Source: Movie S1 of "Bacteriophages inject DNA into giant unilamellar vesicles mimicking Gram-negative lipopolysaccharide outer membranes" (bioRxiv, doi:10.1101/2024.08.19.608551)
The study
The authors build giant unilamellar vesicles (GUVs), cell-free phospholipid membrane spheres carrying Salmonella Typhimurium lipopolysaccharide (LPS) on their outer surface, to mimic the outer membrane of Gram-negative bacteria. The membranes contain no outer membrane proteins. They use them to study how the tailed Salmonella siphovirus 9NA, which recognises the LPS O-antigen, interacts with this surface.

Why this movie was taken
It accompanies the experiment of Fig. 5A, in which GUVs are exposed to 9NA phages in a microfluidic device; phages reach the settled GUVs by diffusion. Magenta is Alexa647-labelled LPS. Green is YO-PRO-1, a DNA-binding dye that does not cross or bind the membrane, loaded in the GUV lumen (10 µM); it becomes bright on binding DNA. DNase (0.5 mg/ml) is present; room temperature. Dye and DNase details are taken from the Fig. 5 legend, as the movie has no detailed caption. Single merged view, 94 frames, about 13 s apart on average, printed clock 0 to about 20 min 46 s. Scale bar 10 µm.

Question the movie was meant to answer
Does DNA signal appear after phage exposure, and if so when, in which vesicles, and where relative to the membrane?

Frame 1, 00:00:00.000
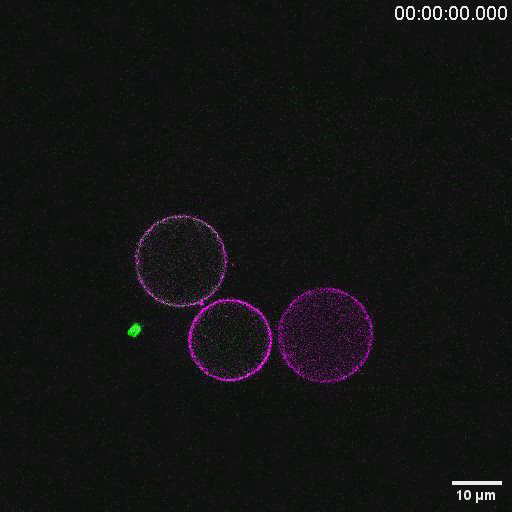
Three cell-free vesicles, each about 16 to 19 µm across, stand in for the outer membrane of *Salmonella*: a phospholipid bilayer displaying LPS outward, with no porins or other outer membrane proteins. Labelled LPS traces a continuous rim around each, and it is densest on the middle vesicle. The right-hand vesicle also has labelled LPS signal through its lumen, probably LPS trapped during formation or let in later.

9NA binds the O-antigen with its tailspikes, and in other work these cleave the polysaccharide, and purified LPS alone can trigger DNA ejection (PMC6024685). A siphovirus must still get its genome across the outer membrane, and the experiment asks whether LPS in a bilayer suffices for that. YO-PRO-1 sits in the lumen and brightens on DNA, while DNase, presumably outside, should destroy DNA released there. Lumenal signal would therefore favour delivery through the membrane, provided the membrane stays sealed to dye and DNase.

The vesicles are not equal reporters. The upper and middle lumens hold a faint, diffuse YO-PRO-1 signal, which fits mostly unbound dye. The right-hand lumen is barely brighter than the fluid around it, so that vesicle probably holds little dye and could stay dark even if DNA entered.

No delivery is evident yet, with no bright focus at any rim. Single phages are too small to resolve. The bright body outside, over 2 µm long, is far too large for one phage; it may be a dye-binding aggregate, and it predates any lumenal signal.

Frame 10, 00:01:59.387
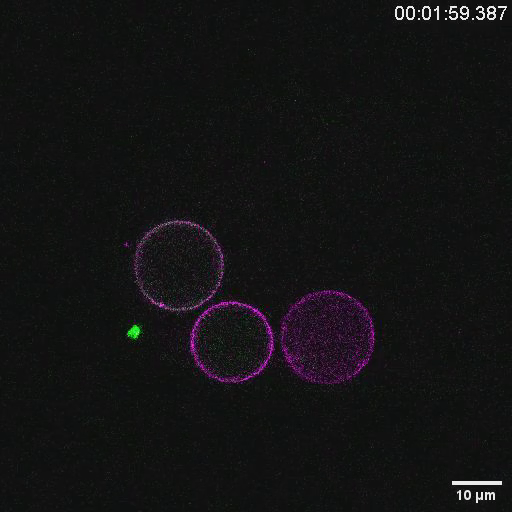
No DNA delivery is detectable in the first two minutes. The diffuse YO-PRO-1 signal in the upper and middle lumens does not rise above frame-to-frame noise, and no focus persists at any membrane. A virion probably diffuses only tens of micrometres in this time, so phages may still be arriving. Those already bound may still be cleaving O-antigen or ejecting DNA below detection. The silence cannot separate these, and the clock may not start at phage arrival.

The vesicles stay round with continuous LPS rims and shift by about a micrometre or less, so there is no gross rupture. The two dyed lumens also keep their signal level, so neither has a pore that drains dye on this timescale; brief pores would be missed. The upper vesicle's rim is paler because some dye-channel signal overlaps its LPS. That was already so at time zero, so it is not evidence of new DNA at the membrane.

The body outside stays bright despite DNase, so if it contains DNA, that DNA is probably protected.

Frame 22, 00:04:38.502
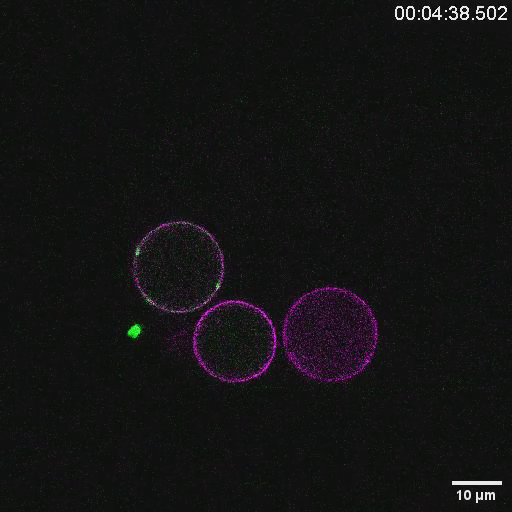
The upper vesicle now shows the first clear sign of DNA at its membrane. Two compact YO-PRO-1 foci sit at its LPS rim, on nearly opposite sides, with a weaker patch at the lower left. A faint spot on the left rim near 3:19 did not persist, and nothing was there at 4:12; the left focus is first hinted at by a faint spot at the same site at 4:25. The bright foci are therefore recent, though they could also have moved into the optical section along the fluid membrane.

Separate spots fit local events, probably 9NA ejecting DNA that meets lumenal dye while still held near its entry site. The foci lie at or slightly inside the rim, too close to assign a side. Phage clusters outside, stained by leaked dye, remain possible, because capsids shield DNA from DNase.

The lumen has not brightened overall, and all three rims stay continuous, so gross rupture is not the cause. The middle vesicle, which holds dye and carries denser labelled LPS, shows no lasting focus, so labelled LPS density alone does not predict which responds first. The right-hand vesicle shows only one faint rim spot, at 3:58, which does not persist; with so little lumenal dye its silence says little.

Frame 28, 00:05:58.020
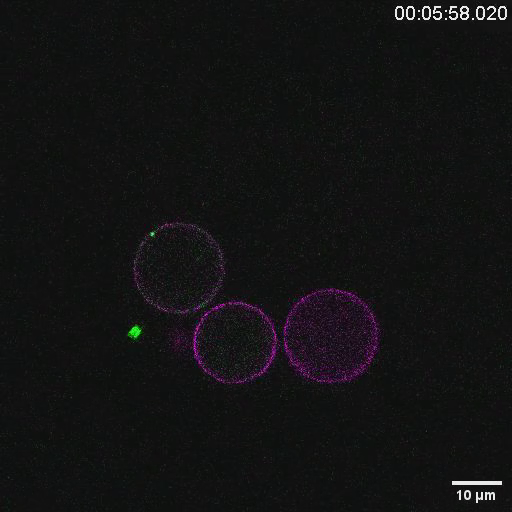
DNA is now appearing on the lumenal side of the upper vesicle's membrane, which earlier foci could not establish. At 4:51 a bright YO-PRO-1 focus lies about 1 µm inside the right rim. By 5:05 it is dimmer and broader, and by 5:18 only a diffuse patch remains, slightly deeper. The left side follows a similar course: a focus at the rim at 5:18, just inside at 5:31, then loosened at 5:44. The rim focus at 5:58 may be a new event or the same DNA moving.

This fits 9NA passing its genome through the bilayer, compact at first and then relaxing into a coil roughly a micrometre or more wide; drift out of the optical section could also blur it. Clusters bound outside now explain these foci poorly.

The LPS rim stays closed; its dimming at 5:58 is shared by all vesicles, so it is not local LPS loss. The middle vesicle shows one faint patch at 5:44 that does not persist, and the right-hand one stays silent.

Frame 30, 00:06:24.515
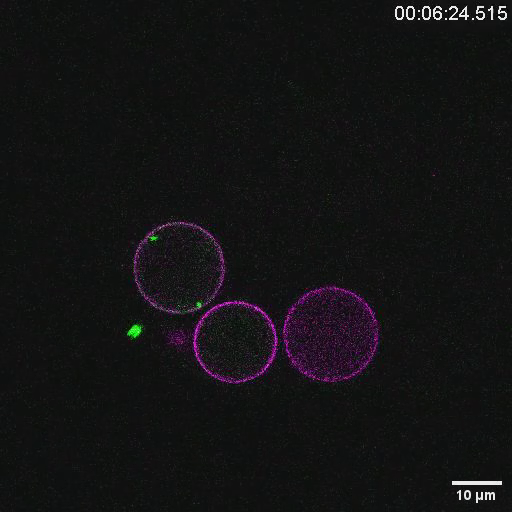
The upper vesicle keeps receiving DNA, and the middle one now gives its first convincing signal. In the upper vesicle, the YO-PRO-1 focus at the upper-left rim at 5:58 is broader and just inside by 6:11, and still bright about 1 µm inside at 6:24. This again fits a genome entering from the membrane. A free genome of about 50 kb could diffuse several micrometres between frames, so its lingering suggests the DNA is still tethered, perhaps to the phage tail, though successive ejections could look similar.

At the lower right, a diffuse patch at 6:11 is followed by a compact focus near the rim at 6:24. That order is the reverse of relaxation, so the focus may be a second ejection, or the same DNA moving through the optical section.

The middle vesicle shows a distinct focus just inside its upper rim at 6:11, gone by 6:24; its DNA probably diffused out of the section. The right-hand vesicle remains silent. All LPS rims stay closed, arguing against gross rupture.

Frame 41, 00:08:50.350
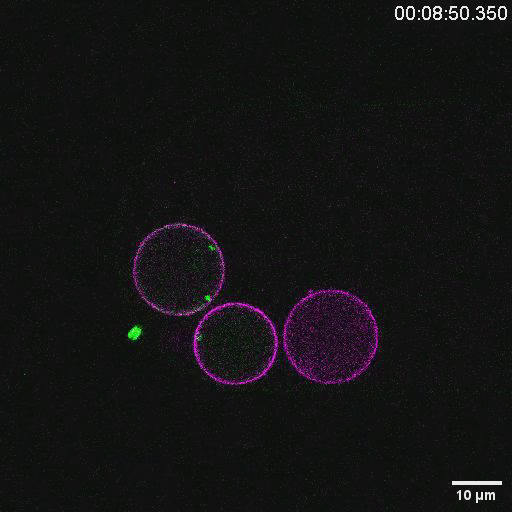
The middle vesicle is now receiving DNA repeatedly, so the upper vesicle is no longer the only active target. Its YO-PRO-1 foci appear at separate sites: top and left at 7:17, lower left at 7:57 and 8:23, upper right at 8:23, and just inside the left rim at 8:50. The top rim focus at 7:17 is a softer patch about 1 µm inside by 7:30, a compact-then-loose sequence here too. Scattered entry suggests individual 9NA phages acting at different sites, although foci could also move along the fluid membrane.

In the upper vesicle, both earlier foci are gone by 6:51, but this need not mean that their DNA was cut loose. In vesicles carrying the T5 receptor, bound T5 phages diffuse along the bilayer and ejected DNA stays attached to them (PMC3871697), so a tethered genome could leave the section. New foci follow, three at once by 7:57. At 8:23 a compact focus lies about 4 µm inside the membrane, strong evidence that DNA reaches the lumen. At 8:37 a dim streak about 4 µm long lies nearby, probably extended DNA or a coil moving during the scan. A 9NA genome of 52.9 kb (PMC4153490) is about 18 µm long when stretched, so a thin, unseen tether is still possible.

The diffuse lumenal signal shows no clear cumulative brightening; released genomes probably disperse or move out of section. The dye stays in, which argues against a lasting pore wide enough for DNase. LPS rims stay closed, and the right-hand vesicle shows no DNA signal.

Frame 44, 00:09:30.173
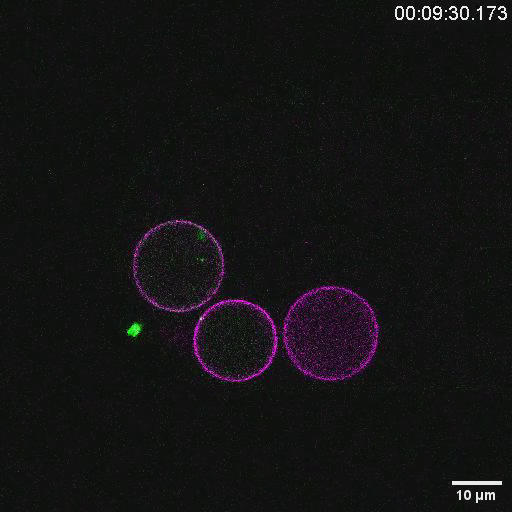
DNA keeps entering the upper vesicle, and the YO-PRO-1 focus at its lower right gives another compact-then-loose sequence. Compact and about 1 µm inside the membrane at 8:50, it is a dimmer patch roughly 2 µm wide at almost the same spot by 9:03. This fits a genome relaxing into a coil while still held near its entry site. By 9:16 a small focus sits at that rim instead, probably a new ejection.

At 9:03 another compact focus lies more than 4 µm inside the membrane, and a fainter one appears at similar depth at 9:30, though they cannot be linked through 9:16. Such DNA has clearly left the rim, yet is not spread out. Relaxation is therefore not a simple clock of time since entry; some DNA may stay condensed or be caught in a compact shape.

The middle vesicle is silent until 9:30, when a small focus appears on its upper-left rim, too close to assign a side. Its entry seems sporadic. The right-hand vesicle still shows no DNA. LPS rims remain closed and the lumens do not brighten overall.

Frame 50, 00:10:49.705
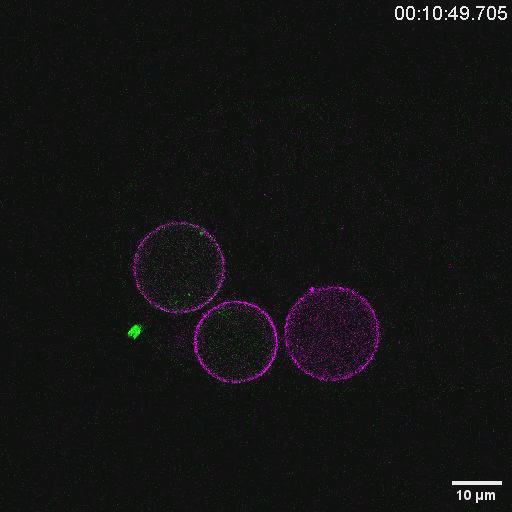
Entry into the upper vesicle reaches its busiest point so far. YO-PRO-1 foci cluster at the upper right by 9:43, and by 10:09 about five DNA bodies are visible at once, at separate rim sites and inside. This suggests several 9NA particles ejecting within a short window, perhaps as more phages bind. By 10:49 only weak foci remain; one quiet frame does not show that entry is ending.

One focus stays 3 to 5 µm below the top rim from 10:09 through 10:36. If it is one genome, it moves far less than a free coil should, so it may be held by a DNA tether or be a larger, slower complex; successive genomes remain possible.

In the middle vesicle, the 9:30 rim focus is followed by a broader patch just inside at 9:43, and a focus then a loose patch recur there by 10:09, supporting lumenal entry.

The right-hand vesicle gains a labelled-LPS spot at its upper-left rim at 10:36, still present at 10:49, without DNA signal: probably a docked LPS aggregate or a membrane bud. All rims stay closed, without clear lumenal build-up.

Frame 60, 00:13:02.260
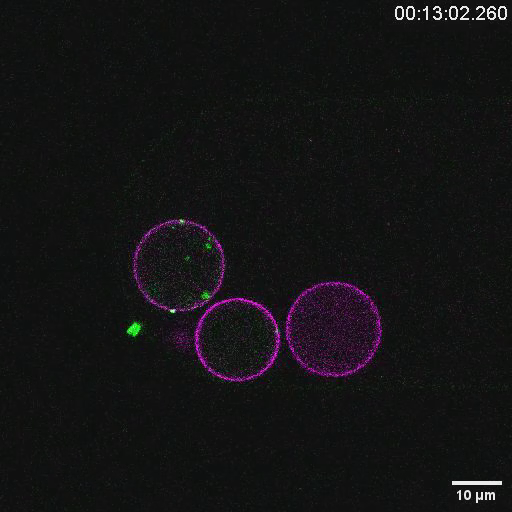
The upper vesicle is still taking in DNA, so the quiet frame at 10:49 was a pause. YO-PRO-1 foci return by 11:16, and at 13:02 about six DNA bodies lie at the membrane and inside, one roughly 7 µm deep near the vesicle centre. A compact pair at the upper-left rim at 11:56 is followed by looser patches about 1 µm inside at 12:09 and 12:22, again fitting genome relaxation, though the bodies cannot be linked with certainty.

One bottom-rim focus behaves differently: two foci sit there at 12:09, and one stays compact and bright from 12:22 to 13:02, overlapping labelled LPS. This may be a stalled or slow ejection, repeated ejections at one site, or a membrane-bound phage-LPS cluster; its side is unresolved. Single T5 phages bound to a receptor-bearing bilayer diffuse far enough to cross several micrometres in seconds (PMC3871697), so a focus this stationary fits a single mobile phage poorly. A looser patch about 2 µm inside at 12:35 hints at release nearby.

The middle vesicle shows a lower-left rim focus at 12:09 that is larger and just inside at 12:22, gone by 12:35, and a faint right-rim spot at 13:02. The right-hand vesicle shows no DNA, and its LPS spot is gone by 11:42, so it detached or moved out of section. All rims stay closed.

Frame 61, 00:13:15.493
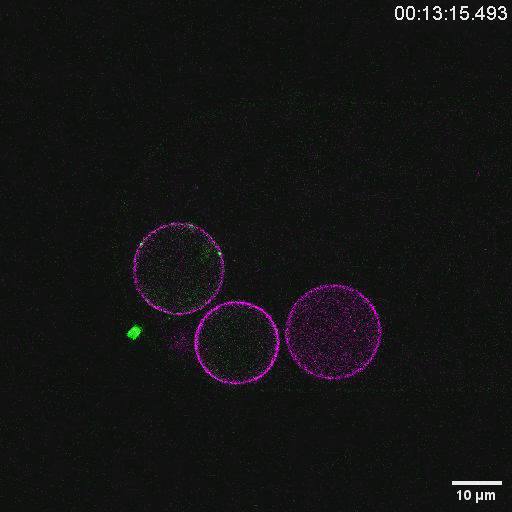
Several DNA bodies in the upper vesicle disperse or leave the section within one 13-second interval, while new ones appear at its membrane. The compact YO-PRO-1 focus inside the upper-right rim is replaced by a dim patch about 3 µm wide, roughly 1 µm deeper, another compact-then-loose sequence that fits a 9NA genome relaxing into a coil. Beside it a small sharp focus now sits on the right rim, and a fainter one on the upper-left rim, probably new ejections.

The bottom-rim focus, stable from 12:22 to 13:02, is gone, so a permanently fixed deposit there is less likely; a slow ejection that finished, or a cluster sliding out along the fluid membrane, both fit. The lower-right and central bodies vanish too. A small shift shared by all vesicles could include focal drift, so dispersal and movement out of the section remain unresolved. Digestion by leaked DNase is less likely, because the vesicle still holds its small lumenal dye.

The middle vesicle's right-rim spot did not persist. The right-hand one stays silent, and all rims remain closed.

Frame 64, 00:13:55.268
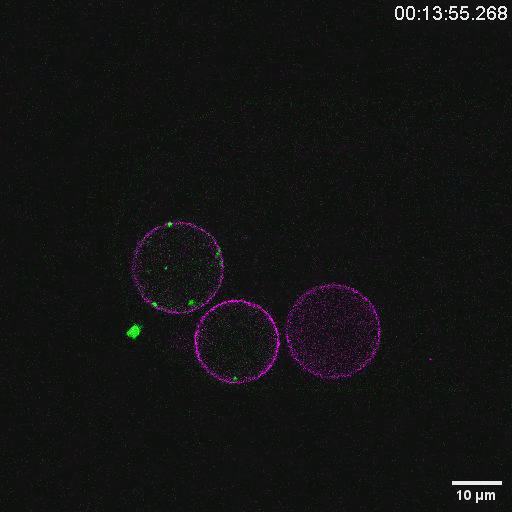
The upper vesicle resumes rapid DNA intake, with at least four YO-PRO-1 bodies at 13:28 and about five at 13:55. Near its upper-right membrane, a body just inside the rim at 13:28 becomes an irregular, multi-lobed signal along the rim by 13:42, then shrinks to smaller spots. Neighbouring 9NA ejections, or one genome spread beside the bilayer, both fit.

At the lower right, a body at 13:28 loosens by 13:42, as expected of a relaxing genome, but a compact one lies about 1.5 µm inside by 13:55, more likely a new arrival than DNA recondensing. A lower-left rim focus lasts all three frames, so it may be a slow ejection or a bound complex. The bottom-rim signal reappears only at 13:28, leaving repeated ejection or a cluster drifting through the section possible.

A small sharp focus 4 to 5 µm deep at 13:42 lies near the centre at 13:55; if it is the same body, it moves freely yet stays compact.

The middle vesicle shows one new focus just inside its bottom rim at 13:55. The right-hand one stays silent; all rims remain closed, and no lumen brightens overall.

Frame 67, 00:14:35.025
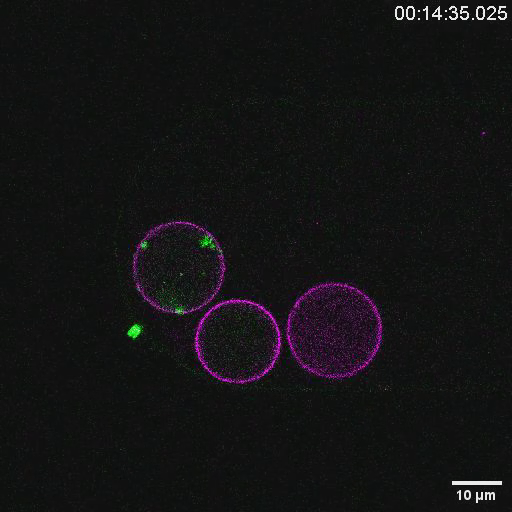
DNA continues to enter the upper vesicle, and its bottom membrane now shows both a lasting source-like focus and loose DNA beside it. The YO-PRO-1 focus there, back by 14:08, stays within about 2 µm along the rim through 14:35, when a faint haze extends roughly 5 µm into the lumen above it. This fits a genome spreading inward from a slow or repeatedly used 9NA entry site, and makes a purely inert bound cluster less likely, although the haze could come from a neighbouring ejection.

Elsewhere, the compact lower-right body at 13:55 gives way to loose patches by 14:08, again as expected of relaxation. At the upper right, a compact pair at 14:21 becomes a lobed patch 2 to 3 µm wide just inside the membrane, from uncoiling, added genomes or both. A new upper-left focus joins it at 14:35.

The middle vesicle shows one brief upper-left rim focus at 14:21, its side unresolved; the right-hand vesicle stays silent. All LPS rims remain closed.

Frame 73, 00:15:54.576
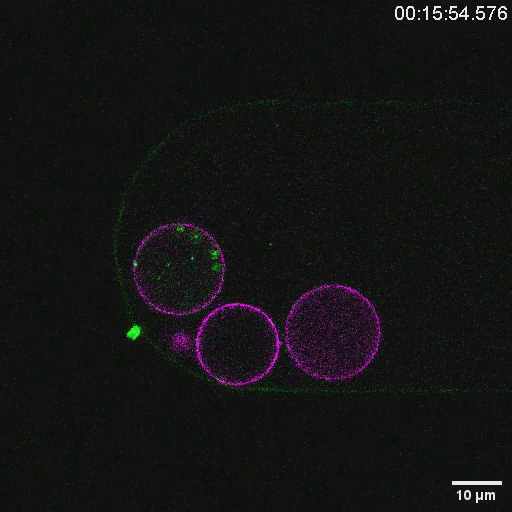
The middle vesicle has its busiest spell of DNA entry and then springs a leak, while the upper one keeps importing DNA. In the middle vesicle, YO-PRO-1 marks DNA at its top and bottom at 14:48, left rim and top at 15:01, just inside its upper right at 15:14, and faintly at its top, left and lower left at 15:28. Its diffuse lumenal dye signal then drops by about 40% at 15:41 and more than 60% at 15:54. The trap walls, only faintly visible until now, start to brighten in the dye channel from 15:28, most strongly at 15:41 beside this vesicle, so they probably bind the released dye. Its LPS rim stays closed and hardly changes size, and the other lumens keep their signal, so a pore or defect in this membrane fits better than bursting or a focus change.

The cause is not shown. With phage T5, conductance through the phage pore rises when ejection ends (PMC3871697), so a channel left by 9NA is possible; so is a spontaneous defect. From here this vesicle reports DNA poorly, and DNase may also get in if the pore is wide enough.

In the upper vesicle, the upper-left rim focus at 14:35 is a looser patch just inside by 14:48. Its right membrane carries foci in every frame, then two looser patches 1 to 2 µm inside at 15:54, so several 9NA particles may be ejecting there in turn. It keeps its lumenal dye, so many entries need not break the seal.

The middle vesicle's labelled-LPS spot on its right rim, from 14:48, carries no DNA signal, so LPS clustering alone does not mark entry.

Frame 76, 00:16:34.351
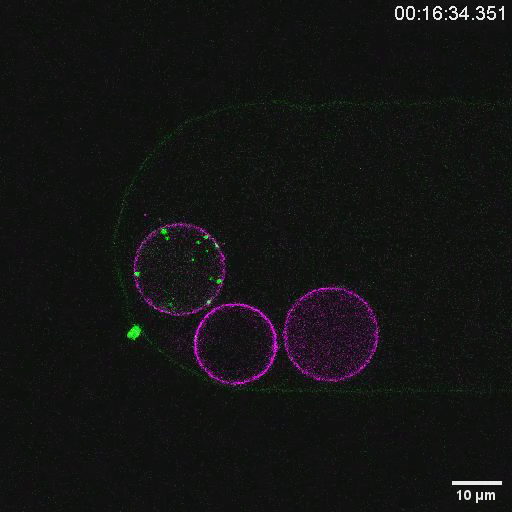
The upper vesicle reaches its heaviest DNA load yet, with roughly ten YO-PRO-1 bodies visible at both 16:21 and 16:34, against about six at its earlier peak. Its size and diffuse lumenal signal hardly change, so a shift of focus or of dye content does not explain this; more 9NA particles have probably bound and are ejecting in overlapping bursts.

Two sites repeat the compact-then-loose sequence: an upper-right rim focus at 16:07 is a haze about 3 µm wide just inside by 16:21, and a bottom-rim focus at 16:21 is a loose patch 1 to 2 µm inside by 16:34. On the right, a focus near the rim appears lower in each frame and is about 1 µm inside at the end, either one tethered genome sliding with the fluid membrane or successive ejections. Several deep bodies stay compact.

The middle vesicle goes on draining: by 16:34 its lumenal dye signal is down by more than three quarters from 15:28, a slowing fall as expected of dye escaping through a small opening. It shows no DNA, but with so little dye left, that no longer argues against ejection. The right-hand vesicle shows none either and holds no clear dye. All LPS rims remain closed, so a closed rim does not prove a sealed membrane.

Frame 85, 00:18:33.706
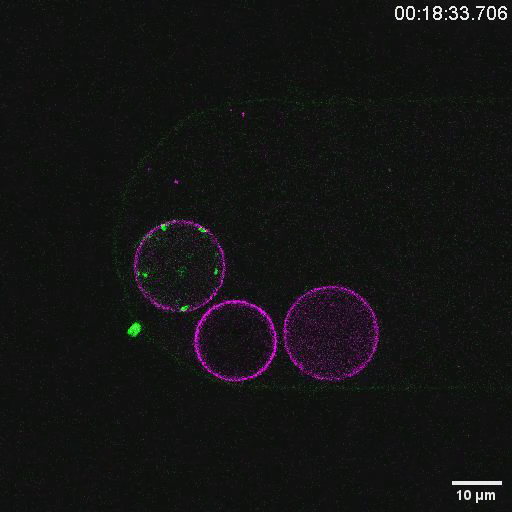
DNA entry into the upper vesicle stays at its highest level, then eases. About a dozen YO-PRO-1 bodies are visible at 17:53, slightly above the 16:34 peak, but by 18:33 only about six compact ones remain, mostly near the membrane. Earlier lulls reversed, so this need not mean bound 9NA is running out.

Most compact bodies at 16:34 are looser patches by 16:47, including the left-rim focus, and fresh rim foci follow by 17:14. This again fits genomes relaxing while other phages eject. A bottom-rim focus stays within about 2 µm from 17:53 to 18:33, either a slow entry site or successive ejections.

At 18:33 a dim haze 2 to 3 µm wide lies near the vesicle centre, about 8 µm from the rim. This is probably relaxed DNA in the lumen, either free or on a thin tether too faint to see, complementing the compact deep bodies seen before.

The middle vesicle has lost nearly all its lumenal dye by 18:33, so its lack of DNA signal is uninformative. The upper one has kept its dye through many more DNA arrivals, so entry itself does not usually open a lasting leak. The right-hand vesicle stays dark in the dye channel. All LPS rims remain closed.

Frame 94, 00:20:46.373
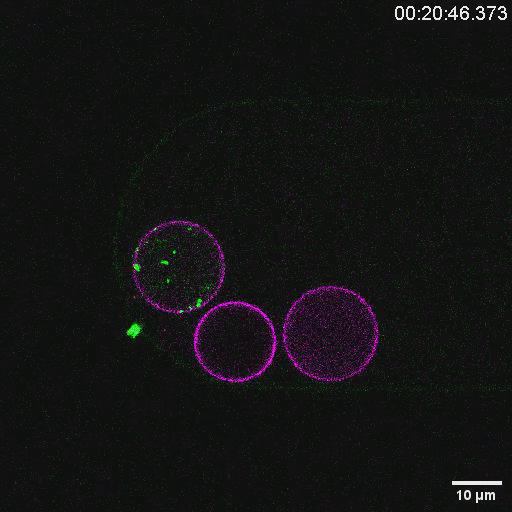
DNA entry into the upper vesicle peaks again, eases and partly recovers, so 9NA ejection is probably still under way as the movie ends. About fifteen YO-PRO-1 bodies are visible at 19:00, the most so far, about six at 20:19, and roughly ten at 20:46. Pale foci overlapping the upper-left LPS rim at 19:00 give way to a lobed cluster at 19:13 and a broader patch just inside by 19:26, as expected if genomes loosen near their entry sites. At 20:46 three compact bodies lie 5 to 6 µm deep. Bright foci mark the left and lower-right membrane, as at 20:19, so these may be lasting or repeatedly used sites.

The other two vesicles show no DNA, but neither now holds dye enough to report it: the right-hand one never clearly did, and the middle one had leaked its dye after 15:28. The upper vesicle still holds its diffuse dye, so its membrane stayed sealed against lasting dye leaks while DNA accumulated inside.

Overall, DNA first appeared at the membrane around 4:38 and then in the lumen, often in the upper vesicle, only sporadically in the middle one before it leaked. This supports an LPS bilayer sufficing for genome delivery without outer membrane proteins. Brief pores remain untested, and the diffuse signal between bodies rises little despite repeated entry.

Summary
9NA recognises the LPS O-antigen with its tailspikes, and in other work LPS alone can trigger DNA ejection (PMC6024685). The vesicles present LPS in a bilayer without outer membrane proteins, and lumenal YO-PRO-1 reports DNA that reaches it. No lasting DNA signal was detectable for about four minutes. Two foci then marked the upper vesicle's membrane at 4:38, and between 4:51 and 5:18 one DNA body just inside it loosened into a diffuse patch, as expected of a packed genome relaxing after entry. By 8:23 DNA lay about 4 µm inside. The middle vesicle responded sporadically from 6:11 to 15:28, then lost its lumenal dye, about 40% within 13 seconds and nearly all by 18:33, while the trap walls lit up with what was probably its released dye. The right-hand vesicle never held clear lumenal dye, so its silence is uninformative. Entry into the upper vesicle came in bursts that grew from about five visible bodies at 10:09 to about fifteen at 19:00, and about ten remained at 20:46. Phages probably kept binding and ejecting independently. The upper vesicle kept both its LPS rim and its dye, so neither rupture nor a lasting leak admitted the DNA there.

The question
DNA signal does appear, first clearly at the upper vesicle's membrane at 4:38 and in the middle vesicle at 6:11. It starts mostly at or just inside the rim, and some bodies then loosen inward (4:51–5:18, 8:50–9:03, 13:02–13:15). Deep bodies at 8:23, 13:02 and 20:46 show DNA in the lumen. The movie therefore answers when and where clearly, but which vesicles only in part: two of the three could report at the start, and one after 15:54. It supports LPS-triggered delivery without outer membrane proteins, yet phages are unseen, no phage-free control is shown, some rim foci cannot be assigned a side, and brief pores remain possible.

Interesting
One vesicle leaks while another, with far more DNA arrivals, stays sealed. Ejection therefore does not usually leave a lasting dye leak, although with T5 conductance through the phage pore rises when ejection ends (PMC3871697). I am confident of the leak, not of its cause: a phage-made channel and a spontaneous defect both fit. Phage-free vesicles and a size ladder of lumenal dyes would test this. Before it leaked, the middle vesicle held similar dye and more labelled LPS than the upper yet showed less DNA; O-antigen length or local phage supply could explain that.

Some DNA lies several micrometres inside and compact (13:55, 20:46), while other DNA loosens near the rim. With T5, ejected DNA stays attached to its phage at the vesicle periphery (PMC3871697). A stretched 9NA genome of about 18 µm could in principle reach the deep positions while tethered, so detachment is not proven. Compact bodies could also be condensed genomes, fragments or DNA bound to phage proteins. Faster imaging in three dimensions with labelled phages would help.

The diffuse signal between bodies rises little despite repeated entry. Leaked DNase is an unlikely reason in the upper vesicle, which retains a far smaller dye. Tethered or locally coiled genomes, movement out of the section, or limited free dye remain possible; Z-stacks and known amounts of encapsulated DNA would distinguish these.

